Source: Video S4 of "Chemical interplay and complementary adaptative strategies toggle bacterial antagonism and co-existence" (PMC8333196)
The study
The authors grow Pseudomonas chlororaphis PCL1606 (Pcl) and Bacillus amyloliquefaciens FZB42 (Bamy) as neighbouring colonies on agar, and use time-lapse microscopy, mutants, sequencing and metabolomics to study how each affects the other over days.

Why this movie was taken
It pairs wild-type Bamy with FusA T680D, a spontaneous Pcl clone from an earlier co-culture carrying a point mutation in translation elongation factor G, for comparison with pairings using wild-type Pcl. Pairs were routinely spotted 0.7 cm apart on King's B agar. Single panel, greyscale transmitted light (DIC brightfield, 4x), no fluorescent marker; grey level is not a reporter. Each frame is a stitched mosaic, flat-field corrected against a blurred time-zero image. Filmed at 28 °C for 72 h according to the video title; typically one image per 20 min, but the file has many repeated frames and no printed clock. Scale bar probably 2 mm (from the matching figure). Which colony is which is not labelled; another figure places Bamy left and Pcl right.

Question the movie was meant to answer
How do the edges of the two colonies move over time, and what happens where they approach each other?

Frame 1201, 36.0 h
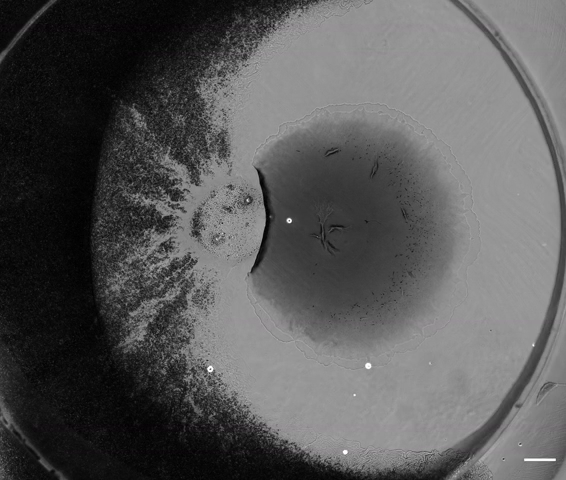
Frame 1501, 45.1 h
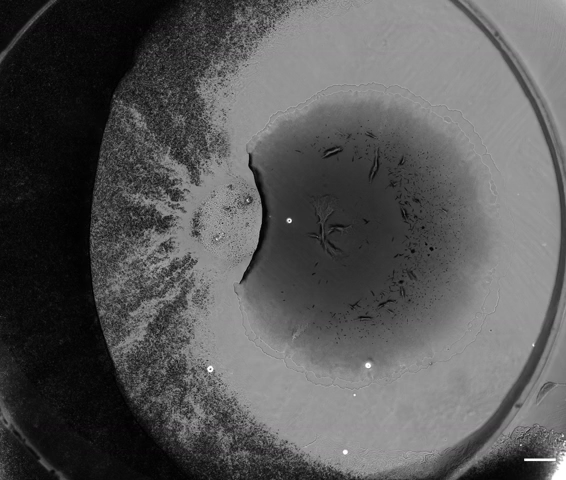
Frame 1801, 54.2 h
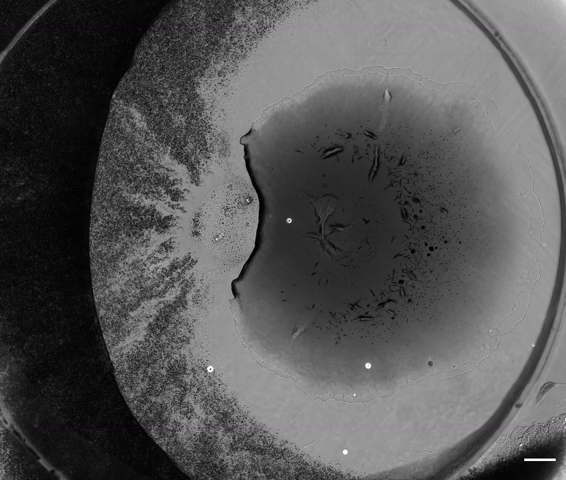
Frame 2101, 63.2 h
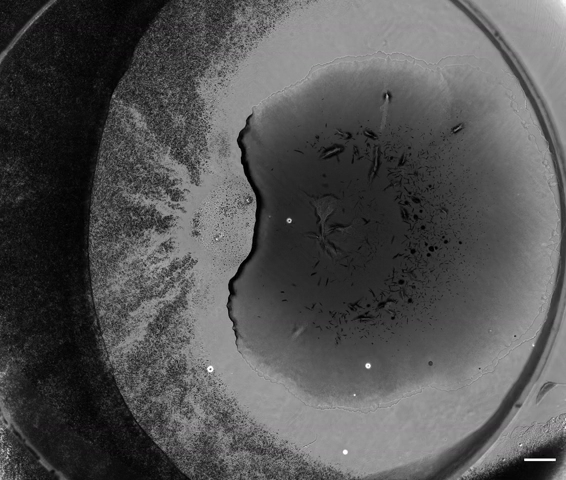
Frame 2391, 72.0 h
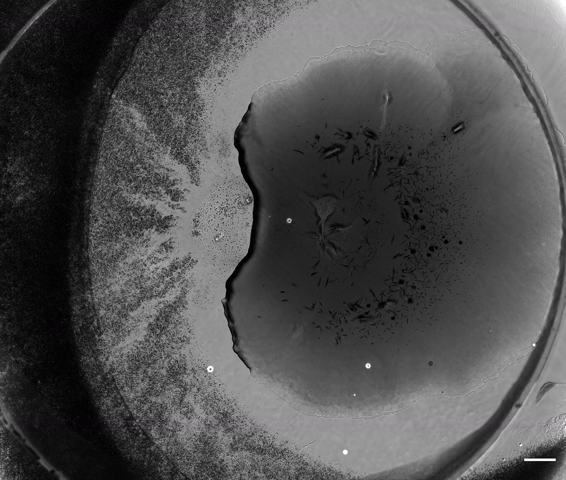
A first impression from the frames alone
Bacillus thinning stops at a sharp arc, holds for about a day, then steps past it and leaves a fine line behind. Seen: a diffuse thinning zone sharpens at about 31-39 h into a smooth, dark-edged arc that barely moves until about 57-60 h. A second granular band then opens outside it, first on the lower flank and later opposite the clone, and the old edge survives as a line. Background: a smoothly spreading inhibitor or simple ageing would be expected to give a drifting border, not a long halt followed by a step. Inference: the line could be a ridge of matrix or of survivors fed by nutrients released from lysed neighbours. Once it forms, it may protect the cells behind it until the inhibitor dose or starvation passes a second threshold.

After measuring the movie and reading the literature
Killing of a bacterial layer nearly halts, then resumes
As Pseudomonas clears away a Bacillus layer, the clearing slows about twenty-fold at a smooth arc some 11 mm away; the Bacillus just beyond darkens before the clearing gets there, and much later parts of that dark rim thin in turn while the old edge stays visible as a line.

What cannot be claimed. No dose, viability, spore or matrix measurement exists here, and Bacillus alone was not filmed, so the cause of the halt is untested. My one attempt to link the rim to the stopping line is confounded and not used.

What is there. In this pairing the cleared area first spreads through the Bacillus layer at roughly 0.3 mm/h. At 37-40 h opposite the clone, and some hours later on the flanks, the edge slows to about 0.015 mm/h and narrows about six-fold into a fine dark arc. Debris moved less than 0.2 px. From about 58 h a granular band opens beyond the arc. By 70 h it is 1.3-2.4 mm wide at 17 of 24 angles by a low threshold, but only 8 of 24 pass a strict one; 7 of 24 merely creep. The old border remains as a line. So the first reader's description is right, with two limits: the halt is a slow creep, and the step is partial.

What the reader missed. Just outside the future arc the Bacillus darkens from about 34 h, while the clearing edge opposite is still 0.5-1.4 mm short; the layer farther out changes less. The change is only 3-5 grey levels near black, though clear agar was steady then.

Does it repeat? A sharp arc or border is in 3 of 4 other movies. Wild type gives early darkening in 2 of 2 strips, a halt at about 64-72 h, and no step to 136 h. The bacillaene mutant gives an arc and a second band with an internal line, but its edge has slowed only about five-fold and still moves at 72 h. The glpK movie settles by eye. The GacS mutant has no arc in 114 h, but also little killing. Each condition is one movie.

Meaning. The account I favour, at 0.5, is an inhibitor whose front slows where Bacillus has become denser or tougher. An ordinary inhibition-zone edge with a bystander rim is close behind and fits wild type well. Lysate feeding, stress-induced matrix, spores or a lifted sheet cannot be separated in one brightfield channel.

In print. The paper reports a second wave of death and stabilisation after 60 h, and its photographs show a bright rim on the halo, including with this clone. I found no mention of early darkening, restart or line in what I read; Figs 3, 5, S5D and S8A were not opened. The nearest known result is a dense, matrix-rich belt of B. subtilis at a set distance from kanamycin. Decisive test: sample the future rim before the front arrives, and repeat with matrix-deficient Bacillus.

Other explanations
1. Ordinary inhibition-zone edge: the inhibitor reaches a limiting dose and the dark rim is a bystander (0.35). For: established behaviour of inhibition zones, and S1 settles for good. Against: it does not by itself explain local darkening ahead of the front or late restart.

2. Ageing or starvation lysis of Bacillus alone (0.05). Against: the arc partly surrounds Pcl, is missing with GacS, and no arc is seen in the single-colony photo at 48 h (S6F). Not excluded at 72 h: Bacillus alone was not filmed.

3. Imaging, stitching or shading artefact (0.02). Against: similar arcs on other plates, stable debris, an arc that does not follow the dish wall.

4. Peeling or flow: the line is the lip of a detached or contracted sheet (0.1). For: smooth, thin, dark, with kinks. Against: streaks inside keep their place while fading. Not excluded for the line itself.

5. Late change of light or focus creating the second band (0.05). Against: the band brightens while clear agar dims. For: light does change after 60 h, and a spike lies near 60 h.

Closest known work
PMC7963483 (opened, passages), nearest: swarming B. subtilis near kanamycin forms multilayers at about 7 mm and matrix-rich wrinkles in a roughly 3 mm band. Same: a dense belt at a set distance from an inhibitor. Left as new: darkening inside an established layer ahead of a retreating edge, the near-halt of that edge there, and a later partial restart that leaves a line.

PMC8333196 (opened; source): same death zone and stabilisation; no restart or line in passages read.

PMC6478825 (opened): matrix protects B. subtilis from the same Pcl strain at contact on LB; not a distant arc.

PMC5180123 (opened): Pseudomonas inhibitor halts a B. cereus edge, with spores at the interface; no lysis front stopping and restarting in passages read.

PMC13505184 (opened): P. chlororaphis phenazine and B. subtilis metabolites; no arc in passages read.

PMC7438516 (search opening only) and PMC8902688 (search opening only): dead cells aid, or lysate helps or harms, neighbours; leads only.

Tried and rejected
Drift as the cause of the halt: rejected. Periodic frame spikes: seen, not tested individually. Arc as a circle around either spot: fit centre matches neither. Rim position as predictor of the arrest line: unusable. Rim registration at the last frame failed, because the Pseudomonas colony had overgrown it; debris used instead. A dark wave entering from the outer field after about 64 h overlaps with dimming light; nothing drawn from it. A general halt-then-step rule: rejected, since S1 shows no step. GacS control of the halt itself: withdrawn, since that movie shows little killing to halt.

